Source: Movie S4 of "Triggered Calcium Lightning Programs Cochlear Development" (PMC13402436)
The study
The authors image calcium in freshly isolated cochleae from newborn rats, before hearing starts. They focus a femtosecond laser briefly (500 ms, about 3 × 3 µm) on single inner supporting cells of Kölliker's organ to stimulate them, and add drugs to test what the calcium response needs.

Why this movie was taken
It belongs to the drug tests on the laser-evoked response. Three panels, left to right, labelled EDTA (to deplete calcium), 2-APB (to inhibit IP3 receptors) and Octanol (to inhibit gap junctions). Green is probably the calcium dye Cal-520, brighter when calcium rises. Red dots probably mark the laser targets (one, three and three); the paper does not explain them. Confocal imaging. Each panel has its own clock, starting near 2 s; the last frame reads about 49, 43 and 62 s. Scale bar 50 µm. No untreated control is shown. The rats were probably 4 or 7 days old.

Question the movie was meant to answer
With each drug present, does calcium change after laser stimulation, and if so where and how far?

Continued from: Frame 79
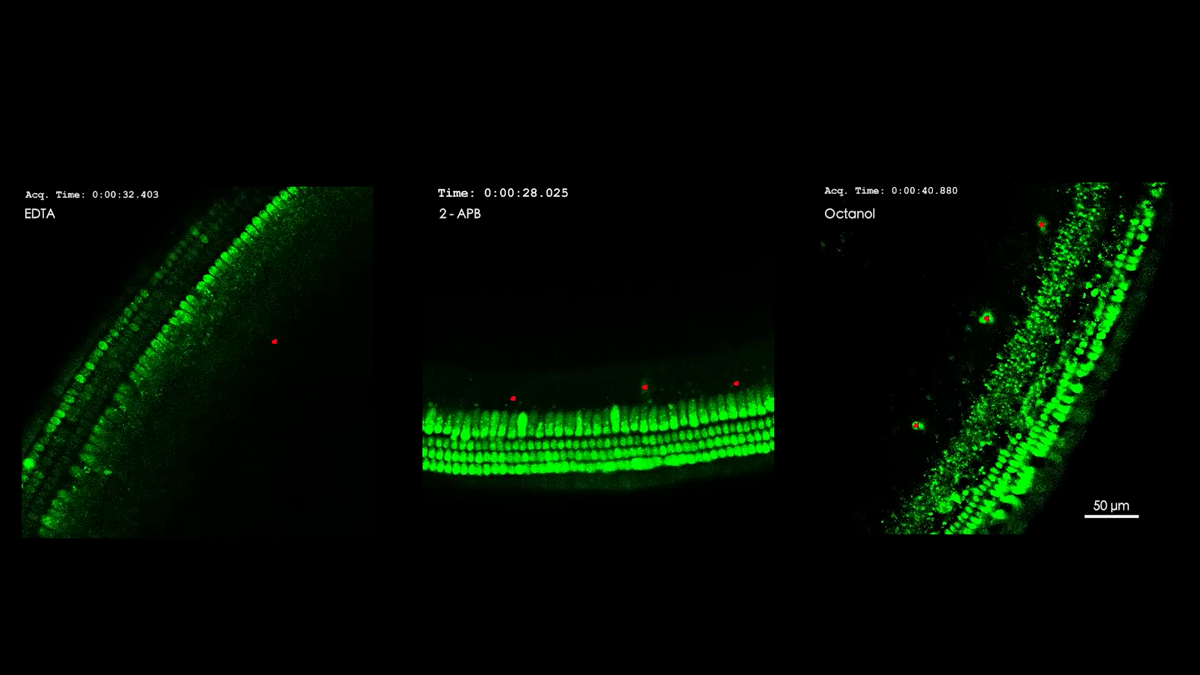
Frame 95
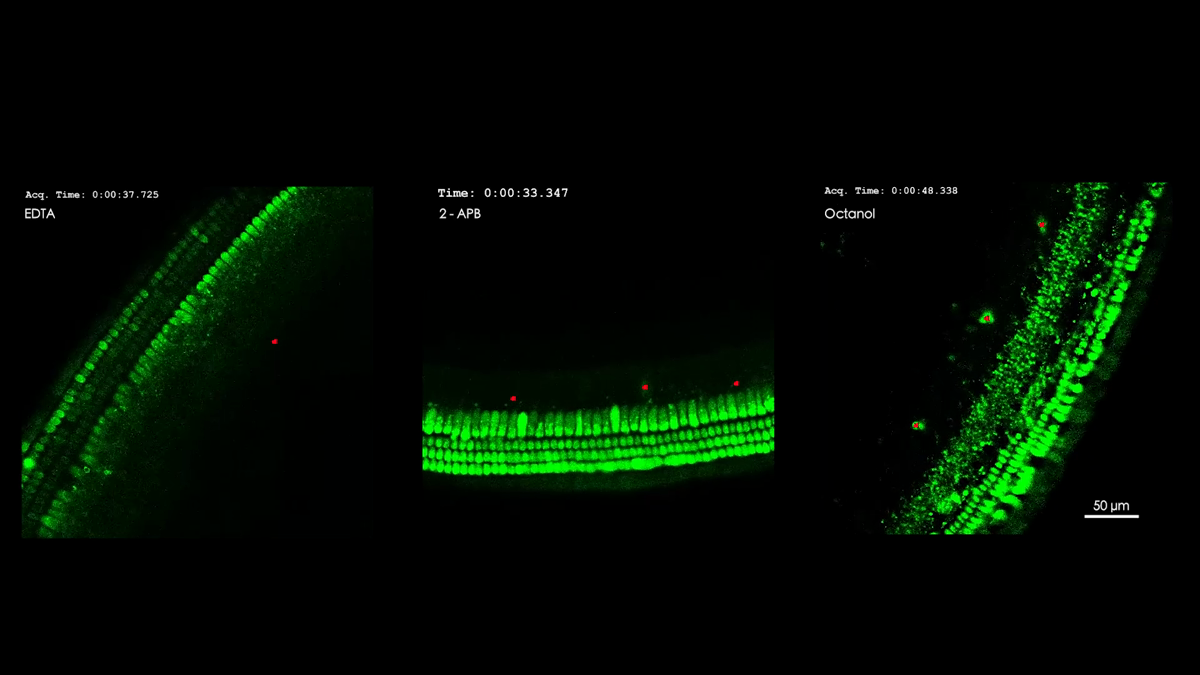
In EDTA, a calcium transient now appears far from the laser target. One cell just lateral to the outer hair cell rows, probably a supporting cell, brightens about threefold between 35.6 and 36.7 s, then starts to decline. It lies some 250 µm from the target and follows presumed stimulation by more than 20 s, with no wave between them, so it is probably spontaneous. It shows that these cells and their dye can still report a calcium rise in EDTA, whether from remaining stores or residual outside calcium. The target itself stays dark about 25 s after its presumed stimulation, so its silence is not a general loss of calcium signalling.

In octanol, the stimulated supporting cells still hold their calcium high at 48.3 s, about 43 s after the rise was first seen. Separate small spots keep lighting up between the targets, one as far as 50 µm from the middle target and strongest near 46 s, but no front links them. A plateau this long probably needs continued calcium entry or impaired clearance, so lasting laser injury remains possible alongside signalling.

In 2-APB, the middle targeted cell keeps most of its calcium rise about 20 s after presumed stimulation, easing only slightly. So the panels separate a target that does not respond (EDTA) from targets that respond without spreading, at one site of three in 2-APB and at all three in octanol.

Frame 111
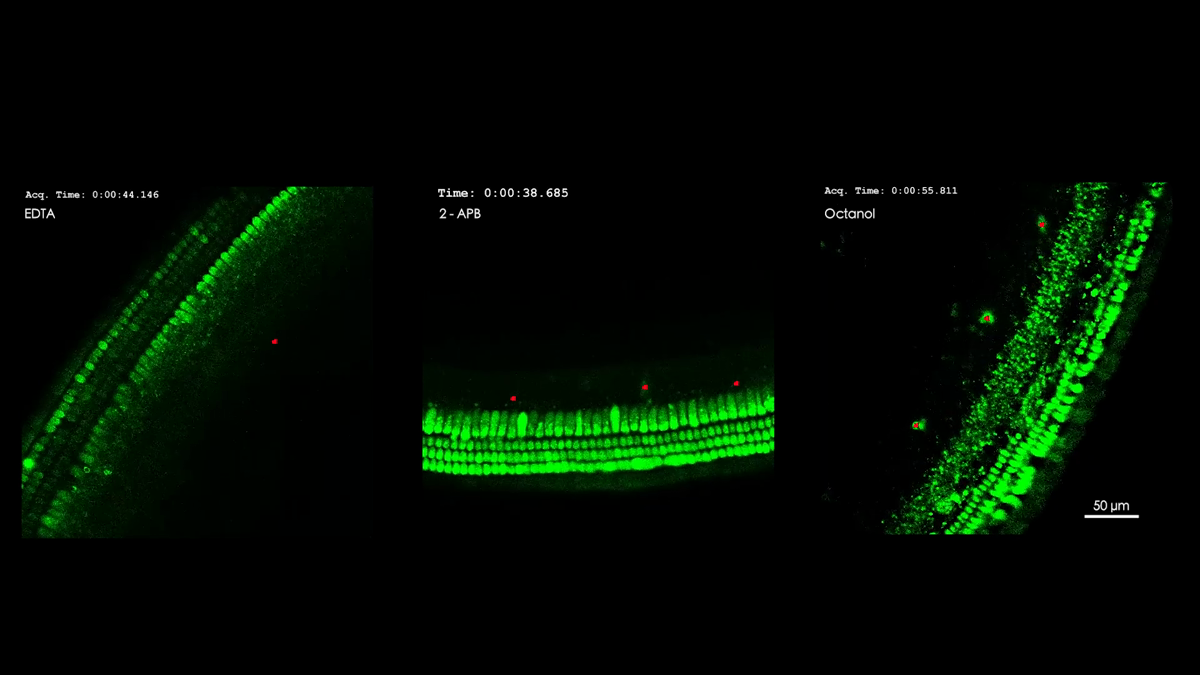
In 2-APB, a second patch of Kölliker's organ raises its calcium, away from any target. A weak Cal-520 patch of about 28 × 17 µm, between the middle target and one outer target and some 50 µm from the former, strengthens after 33.3 s, peaks near 37 s and is just starting to fade at 38.7 s. Nothing bridges it to the middle target, which keeps most of its own rise, so it is probably a spontaneous event. Supporting cells can therefore still generate small calcium rises here, which suggests that 2-APB has not fully silenced the tissue, by incomplete IP3-receptor block or through another calcium route.

In octanol, the stimulated supporting cells still hold high calcium at 55.8 s, about 50 s after the rise was first seen. Small Cal-520 spots some 15–35 µm from the middle target come and go without moving outward together, so they still look like separate local events and not recruitment. Cal-520 binds calcium tightly and may be near saturation in the brightest cells, so a partial recovery in the targets, or small rises in the hair cells, could go unseen. The plateau therefore shows incomplete clearance, not necessarily constant calcium.

In EDTA, the target remains dark about 31 s after presumed stimulation, while the cell that flashed beside the outer hair cell rows recovers almost to its resting level within about 10 s. Its prompt recovery contrasts with the octanol targets' failure to clear.

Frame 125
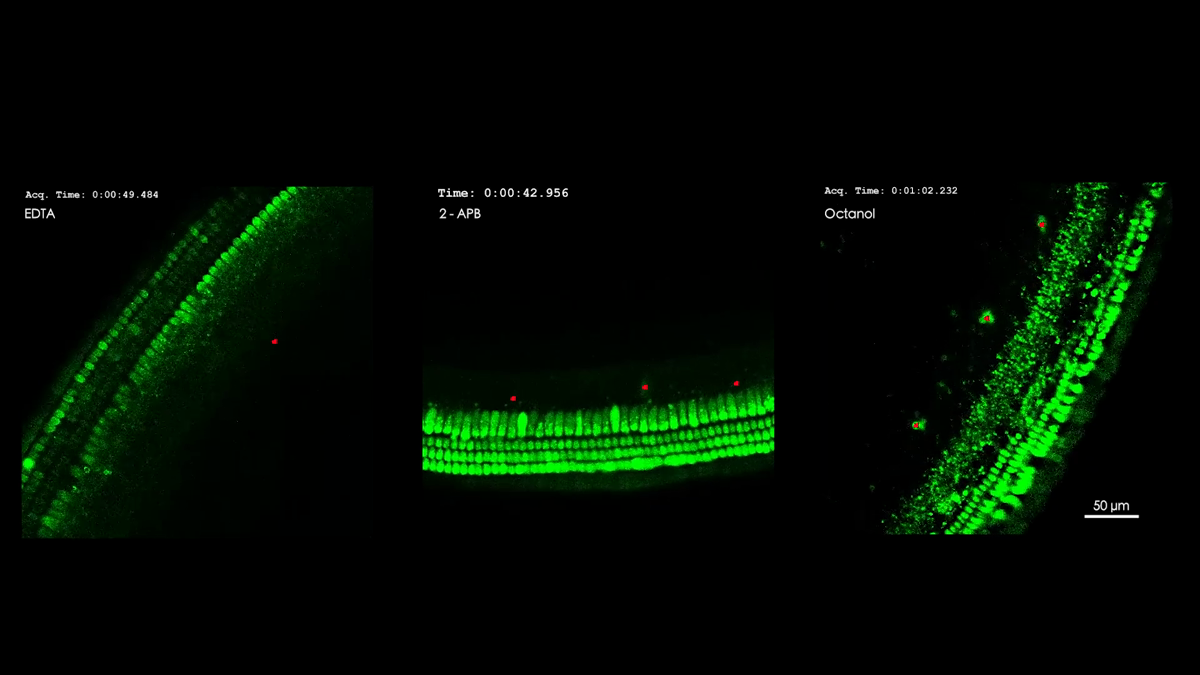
The tissues end the recording with the laser responses still local. In octanol, the stimulated supporting cells carry a strong signal at 62.2 s, about 57 s after it first appeared, and Kölliker's organ around them launches no wave, though small separate spots still light up, two of them about 45 µm from one outer target. Because the signal has hardly decayed, it may not be purely physiological: injured, calcium-overloaded cells or laser-induced autofluorescence could look similar.

In 2-APB, the middle targeted cell keeps about three-quarters of its peak rise at 43.0 s, 30 s after presumed stimulation, while the other two targets never responded. The second, untargeted patch is fading in place, as a spontaneous event would.

In EDTA, the target shows no response at 49.5 s, about 36 s after presumed stimulation. The inner hair cell row has lost about a quarter of its signal, gradually and from before the laser gap, while cells lateral to the outer rows have gained; a slow focus shift probably explains much of this.

Taken together, the movie fits a response reduced by 2-APB, absent at the single EDTA target, and unable to spread in octanol. It does not show that 2-APB abolishes initiation. Undrugged tissue in the same study gives comparable local, lasting rises at low laser power and waves at higher power, so an unknown laser dose remains an alternative to drug action.

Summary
Before hearing starts, supporting cells of Kölliker's organ raise calcium spontaneously. In other work, ATP acting on P2Y receptors drives store release, and ATP release and gap junctions carry the wave to cells near the inner hair cells. Here a laser replaces the spontaneous trigger. In octanol, three targeted supporting cells raise calcium between 2.2 and 5.6 s, across a clock gap that probably hides the stimulus. They climb for several more seconds and stay bright to 62.2 s, each covering only a cell or two. From about 31 s small separate spots come and go 15–50 µm from the targets, without a front. In 2-APB (gap 9.6–13.1 s), the middle target starts to rise at 14.1 s, about doubles by 25–26 s and keeps most of that rise to 43.0 s, within about 20 µm; the other two stay silent. That tissue also shows two probably spontaneous patches, one fading from 2.1 to 10 s and one peaking near 37 s. In EDTA, after a similar gap (9.7–13.2 s), the target stays dark to 49.5 s, though one cell beside the outer hair cell rows flashes at 36.7 s. No hair cell row responds in step with a target. This fits 2-APB-sensitive initiation that is reduced but not abolished, and spread needing gap junctions or hemichannels.

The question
Partly answered. With EDTA, calcium does not visibly change at the one target (compare 2.2 s with 13.2, 20.6 and 49.5 s), although cells elsewhere still show brief rises. With 2-APB, one of three targets responds slowly and locally, with no wave (9.6 s against 18.4, 25.9 and 43.0 s). With octanol, calcium rises at all three targets but the main response stays within about 20 µm (2.2 s against 15.3, 40.9 and 62.2 s). The movie cannot show that the drugs cause these limits. Stimulation times are inferred, dye is dim at silent targets, and the laser power is not given. In the same study's undrugged power series (Movie S3), 19 mW evokes no clear response, 22 mW evokes slow local rises that last minutes, and 28–36 mW evokes waves spreading at roughly 6–16 µm/s. A weak laser dose could therefore look like a drug effect.

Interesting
1. The octanol response hardly decays in about 57 s, while a spontaneous flash in the EDTA tissue recovers within about 10 s. Continued calcium entry, trapped messenger, laser injury or autofluorescence could explain the plateau. Octanol is not required for persistence, since undrugged low-power targets also stay bright. The persistence is clear; its cause is not. Test with an injury dye such as propidium iodide, calcium removal after the rise, and laser stimulation of unloaded tissue.

2. In 2-APB, a targeted cell and two untargeted patches still show raised calcium, although the first patch could have begun before the drug acted fully. IP3-receptor block may be incomplete, or another calcium route may contribute. The signals are clear; the cause is a guess. Test with a dose series, a more selective IP3-receptor blocker, and matched laser power over many targets.

3. The EDTA target is silent although, in other work, lowering outside calcium makes this tissue more active, probably by opening connexin hemichannels [PMC3408374, PMC7015667]. Drained stores, or a missed or weak hit on one dim target, may explain it better than lack of calcium entry. Confidence is low with one target. Test with a calcium-free solution without long incubation, store depletion by thapsigargin, and a final ionophore check that the dye can respond.

